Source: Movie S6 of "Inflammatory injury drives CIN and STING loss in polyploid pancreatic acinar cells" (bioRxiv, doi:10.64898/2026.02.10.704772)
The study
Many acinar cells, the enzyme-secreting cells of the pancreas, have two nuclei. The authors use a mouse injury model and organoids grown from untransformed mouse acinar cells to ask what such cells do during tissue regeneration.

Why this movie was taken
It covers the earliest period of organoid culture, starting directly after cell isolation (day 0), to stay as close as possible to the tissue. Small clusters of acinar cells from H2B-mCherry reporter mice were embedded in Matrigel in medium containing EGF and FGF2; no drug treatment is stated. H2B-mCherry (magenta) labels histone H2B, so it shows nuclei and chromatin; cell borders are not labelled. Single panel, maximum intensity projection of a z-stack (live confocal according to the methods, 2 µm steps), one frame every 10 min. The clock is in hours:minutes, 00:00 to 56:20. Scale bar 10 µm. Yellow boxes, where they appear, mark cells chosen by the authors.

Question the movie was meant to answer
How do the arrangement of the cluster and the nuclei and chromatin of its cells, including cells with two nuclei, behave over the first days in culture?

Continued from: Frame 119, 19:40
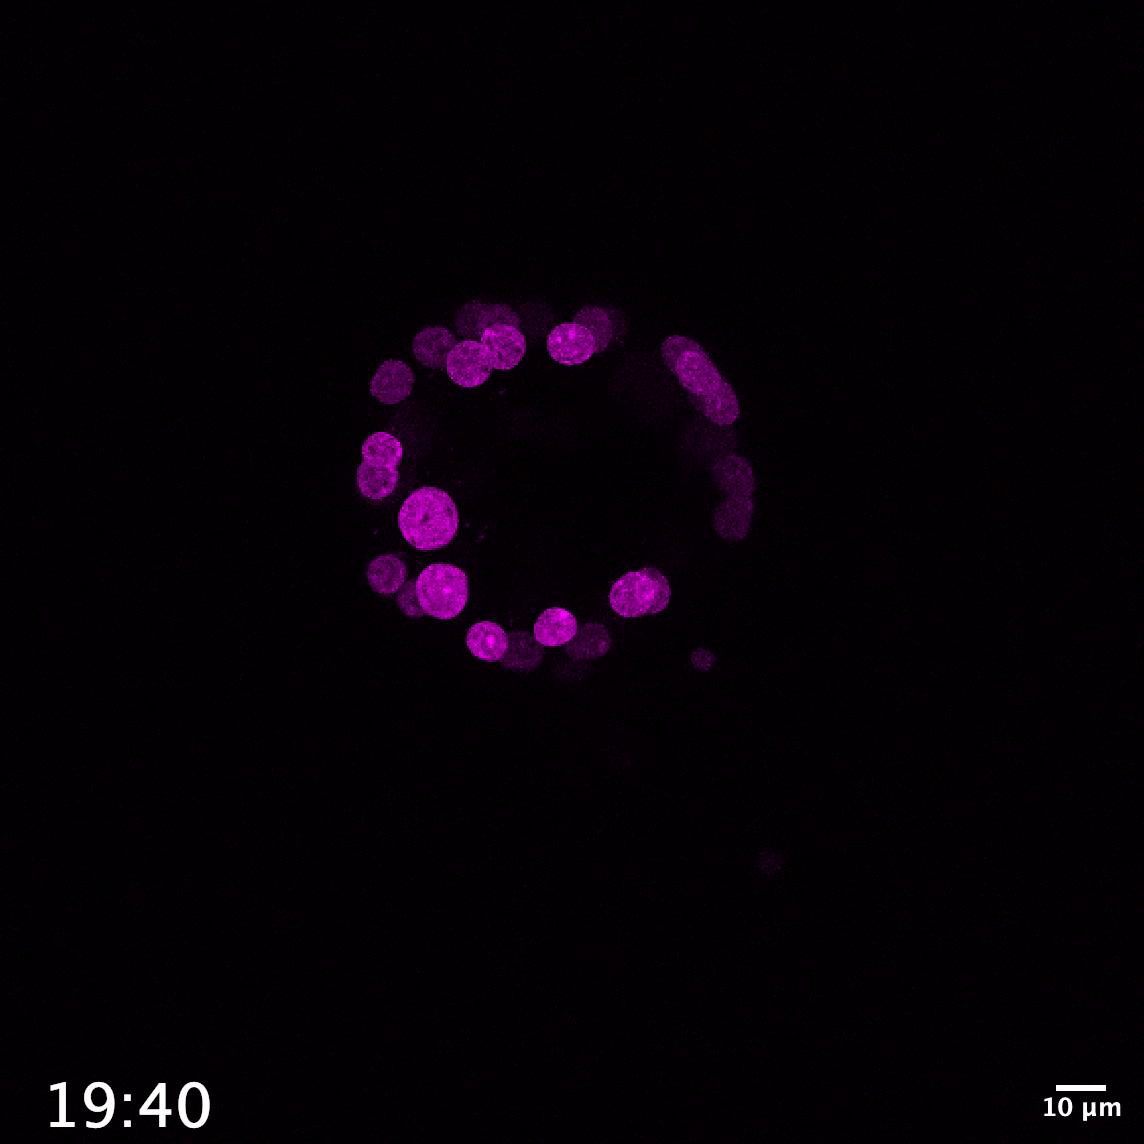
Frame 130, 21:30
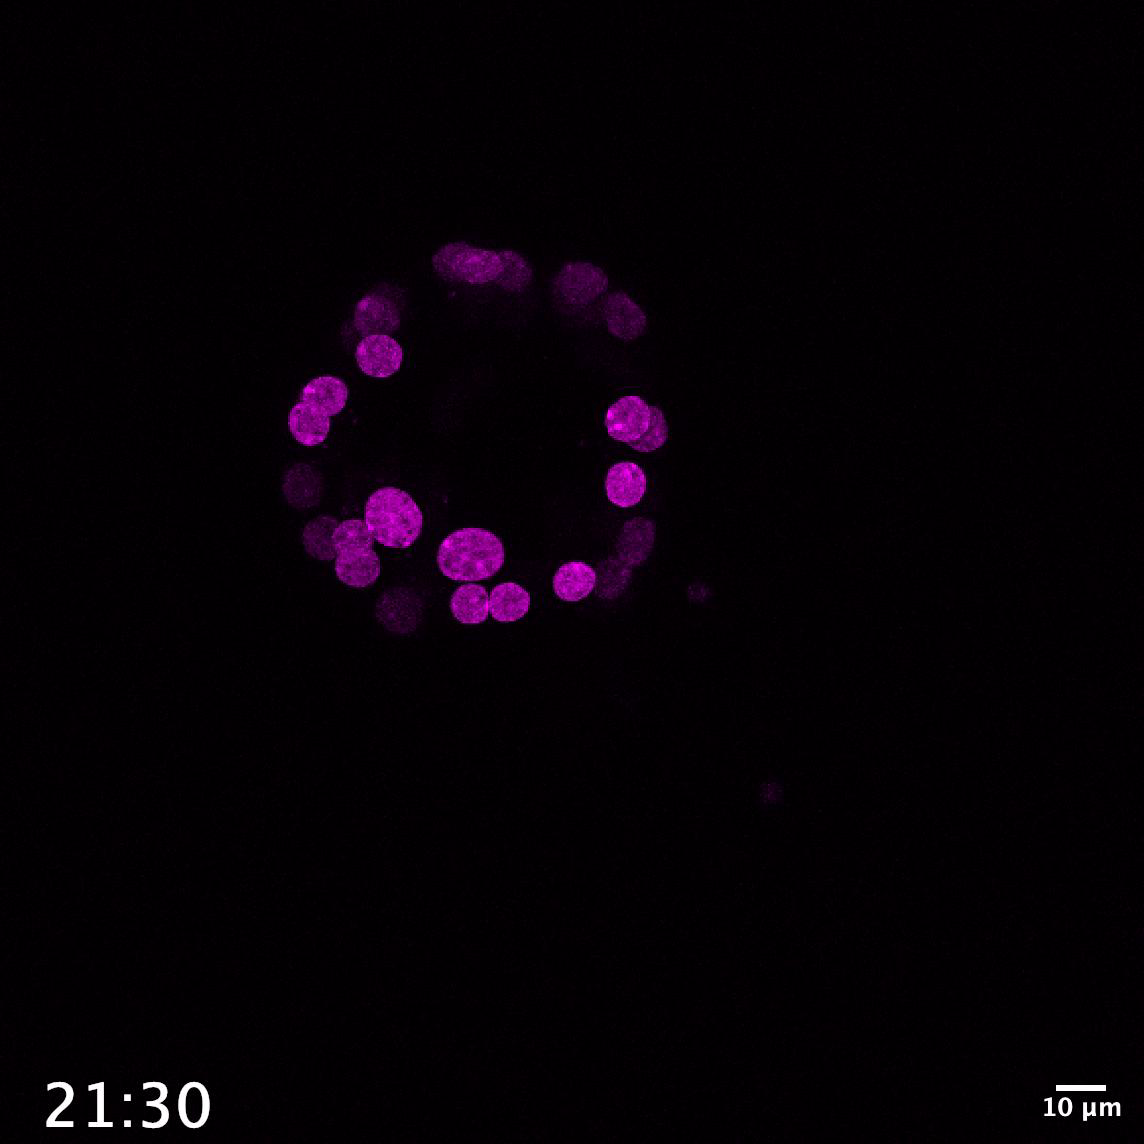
The cluster's anticlockwise turning is now faster and more coherent. Nuclei on opposite sides each advance about 50-55° around the ring in 110 minutes, against 15-30° in the previous 90, so the reversal has become sustained rotation, probably because more cells now align their traction. The ring also travels about 16 µm by 21:10 while the far outer nucleus moves only 1-2 µm. That nucleus then shifts about 12 µm without the cluster following, so it is no longer a reliable reference.

The large nuclei lag at roughly 30° and 45° and move inward, the lower by about 8 µm, as two small nuclei slip past on its outer side. Crowding, a change in depth or apical nuclear movement could explain this. Their spacing reaches about 19 µm, then 17, weakening the shared-cell reading. The two passing nuclei stay together throughout, as do the upper-flank pair, making both stronger binucleate candidates. Chromatin remains mottled, with bright foci, probably chromocentres; no nucleus condenses for mitosis.

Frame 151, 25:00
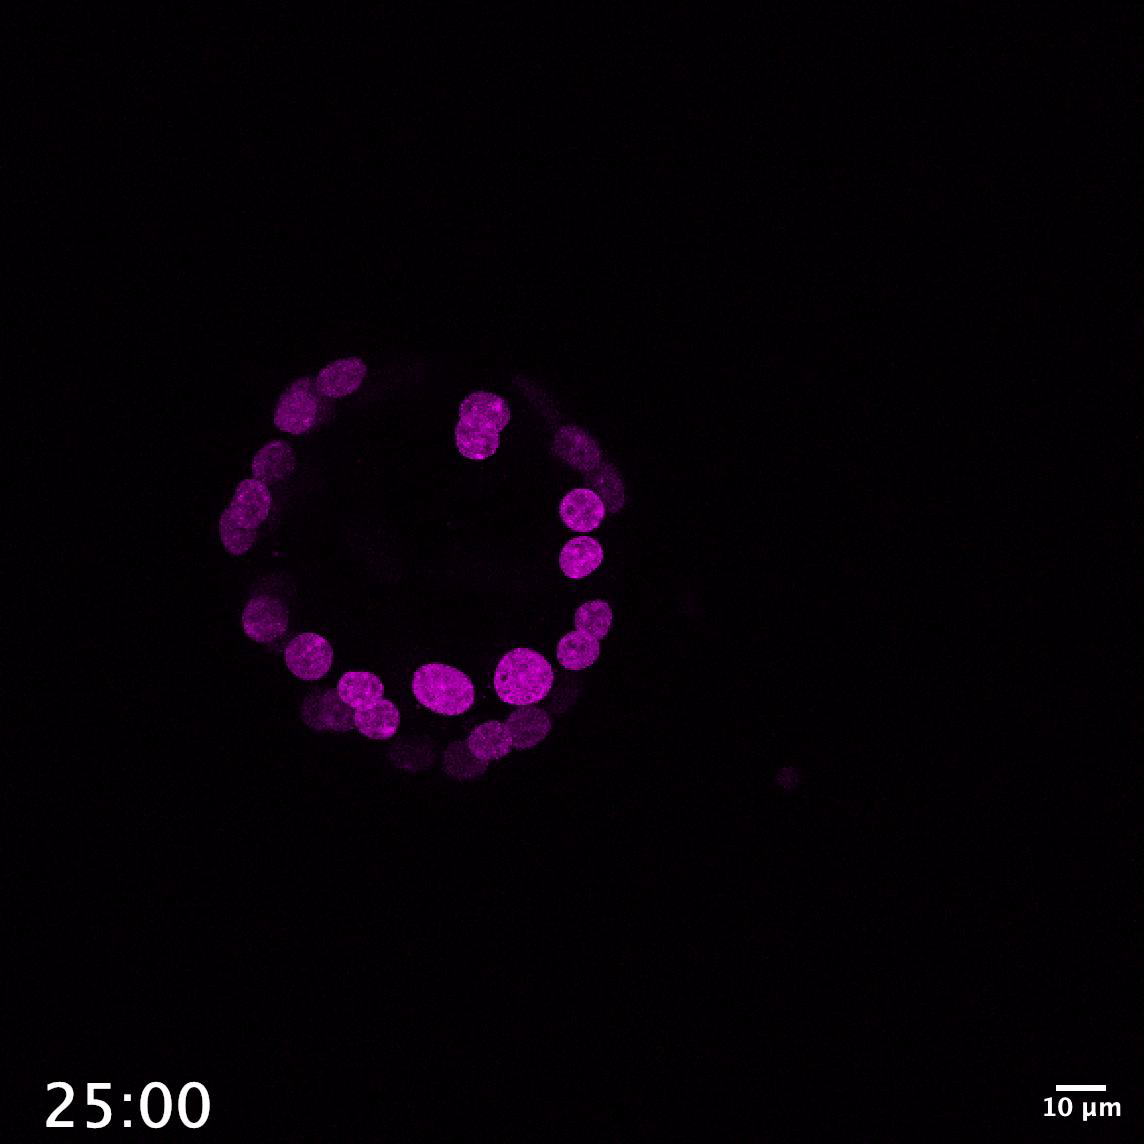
The cluster alternates between turning and mostly travelling, while its wall stays coherent. Anticlockwise rotation continues to about 22:40, slows to roughly 10° per hour until 24:20, then resumes. Meanwhile the ring keeps moving, about 28 µm overall, against some 4 µm for the distant nucleus. The body beside the rim also stays behind, so it is not firmly attached as I suggested. Probably the cells' traction stays biased in one direction while its rotational component varies.

Cells still slide past neighbours: many small nuclei advance 60-80° around the ring, the large ones only 45-57°. The large nuclei close to about 13 µm, then return to 16-17 µm, leaving shared-cell status open. Other close pairs cross the ring intact, strengthening their candidacy, but two separate flank nuclei converge from about 22 to 10 µm, showing that proximity alone can mislead. Chromatin remains mottled interphase; modest widening, to roughly 80-85 µm, could reflect lumen growth or flattening.

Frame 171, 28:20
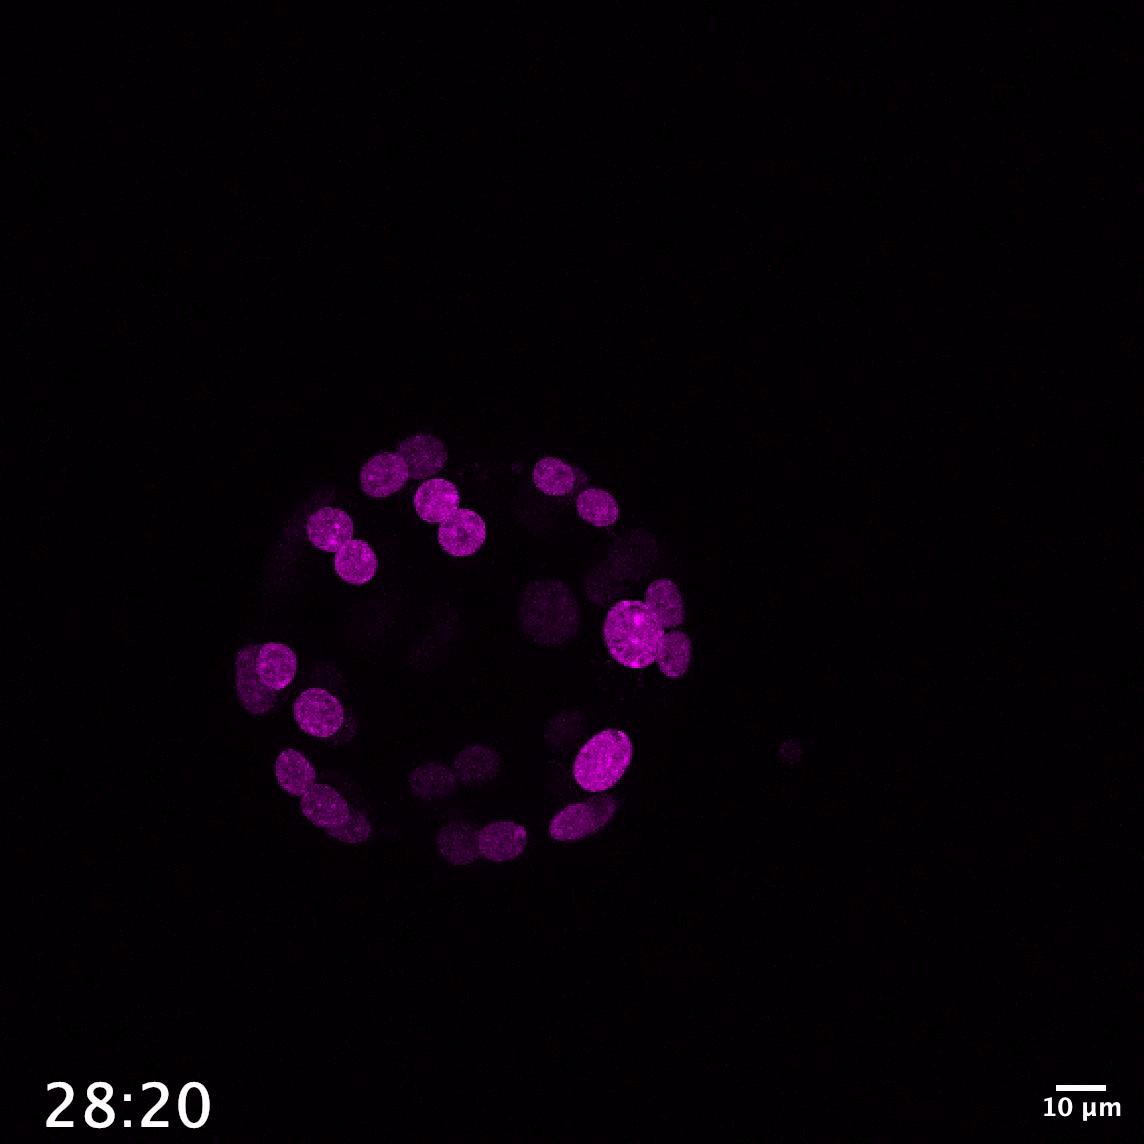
The cluster keeps rotating anticlockwise, but different cells move at different speeds within the coherent wall. Several small pairs advance about 70-85° around the ring, faster after 26:40. The leading large nucleus surges by about 45° until then and almost stalls, while the other lags. The large nuclei therefore separate from 16 to about 30 µm by 27:20, then ease back to about 26 µm. If they share a cell, it must be broad and its nuclei mobile; they could equally be neighbours, and spacing alone cannot decide.

Two small nuclei overtake the leading large nucleus along its outer side and stay together, strengthening their binucleate candidacy. A right-flank pair instead opens to about 14 µm, then touches again as it crosses the top, so contact varies even between persistent partners.

Faint nuclei, including a third large one, appear inside the projected ring. They probably belong to the cyst's upper or lower wall as it tilts, rather than filling the lumen. Widening to roughly 86-91 µm fits lumen growth or flattening. Chromatin remains mottled interphase, without visible division.

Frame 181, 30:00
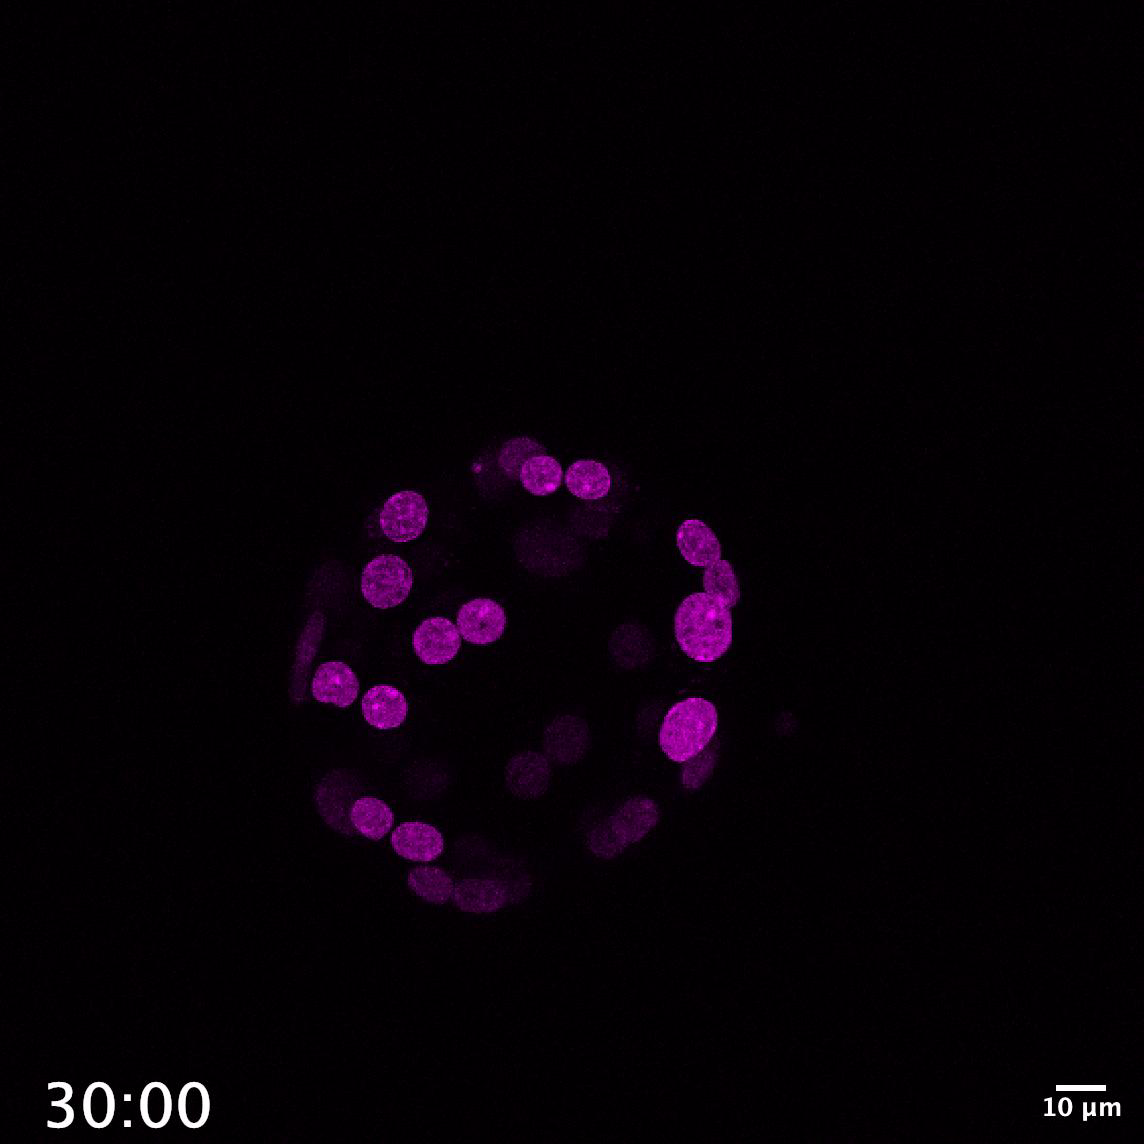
The cluster keeps turning anticlockwise while it travels about 11 µm, and its cells still move unevenly: small nuclei on the left flank advance about 40-50° around the ring, most on the right about 20-25°. The leading large nucleus advances only about 10°, and both small nuclei that were beside it have now passed it as a pair. The trailing large nucleus gains on it, narrowing their separation from 26 to about 21 µm, so last interval's widening was partly reversible and their shared-cell status stays unresolved.

One bright pair swings inward across the projected ring, turning by roughly 75° yet staying within 11 µm, a strong binucleate candidate. The pair beside it opens from about 8 to 14 µm, weakening its case.

A dim nucleus in the left wall appears as a sliver about 18 µm long, probably a flattened nucleus seen edge-on, suggesting a stretched cell. The distant nucleus drifts about 6 µm in the same direction as the nearby flank, possibly dragged through Matrigel by cell traction. Chromatin remains mottled interphase.

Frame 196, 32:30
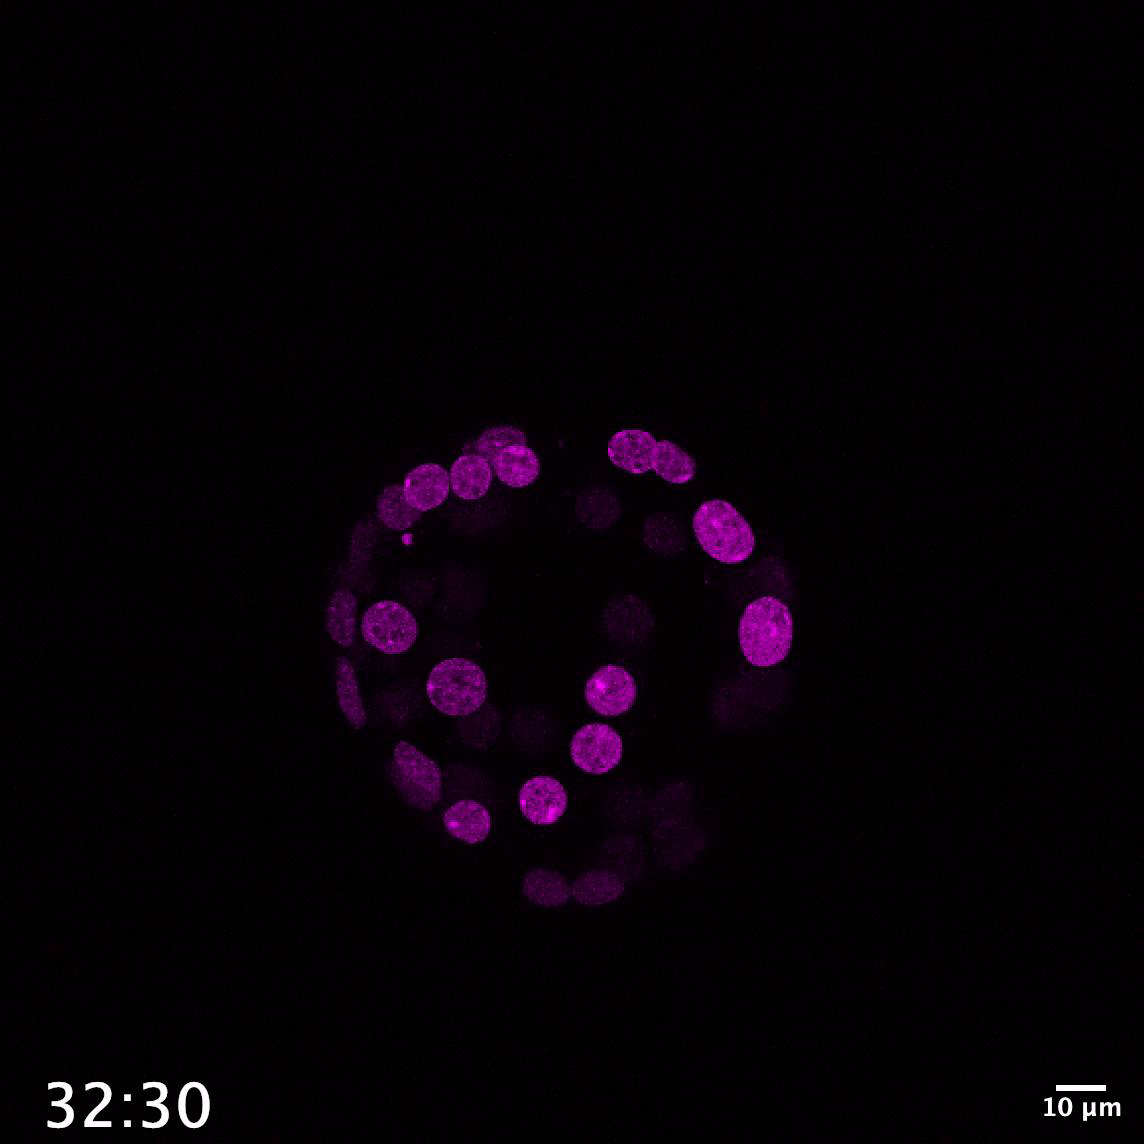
The cluster keeps rotating anticlockwise, and the large nuclei now move with the wall. Both advance about 25° around the ring and hold about 19-24 µm apart, so last interval's catching-up has stopped; moving in step fits either one broad binucleate cell or two tightly joined neighbours. The small touching pair ahead moves faster, about 36°, opening a gap, yet its nuclei stay within 10 µm. The bottom pair also keeps its 10 µm spacing over about 40°. Both remain strong binucleate candidates.

The inner pair swings across the ring and opens from 8-10 to 12 µm, while its neighbours spread to 16 µm, weakening both cases. Along the top, three nuclei sit about 9 µm apart in a chain, so proximity alone cannot assign partners.

The left-wall sliver broadens into an oval as it turns, confirming a flattened nucleus seen edge-on, and other thin profiles line that flank, probably in stretched cells. Chromatin remains mottled interphase. The distant reference nucleus is no longer distinguishable, so the roughly 9 µm shift could include drift.

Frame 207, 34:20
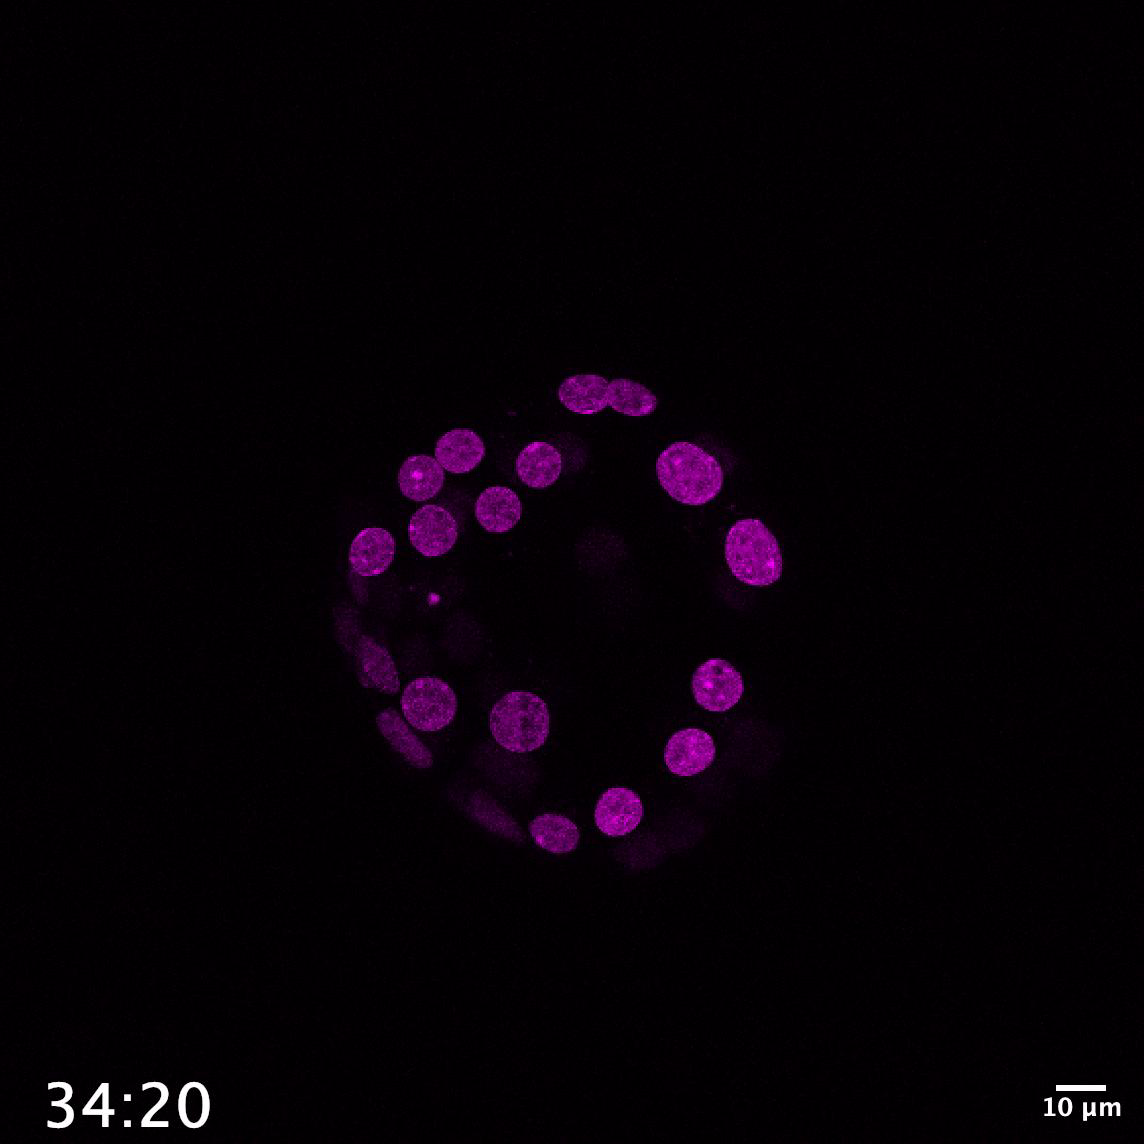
The cluster now combines slow anticlockwise turning with rolling. The large nuclei advance only about 10° around the rim and the touching pair ahead about 12°, compared with 25° and 36° over the previous interval. Meanwhile bright nuclei on one face sweep down and across, the inner pair reaching the right wall, while a faint nucleus, probably on the opposite face, moves the other way. Opposed motion of two faces fits an axis tilting into the imaging plane, probably because the cells' collective traction on Matrigel is changing direction.

Rolling also disperses the top chain: its spacing grows from 7-9 to 12-14 µm as two nuclei slide past on its outer side, about 10 µm apart, a new binucleate candidate. The leading pair stays touching, strengthening its case; the inner pair opens to about 14 µm, weakening its case further. The large nuclei remain about 20 µm apart.

A lower-left oval narrows to a sliver as it turns, again indicating flattened wall nuclei. Chromatin remains mottled interphase, without visible division.

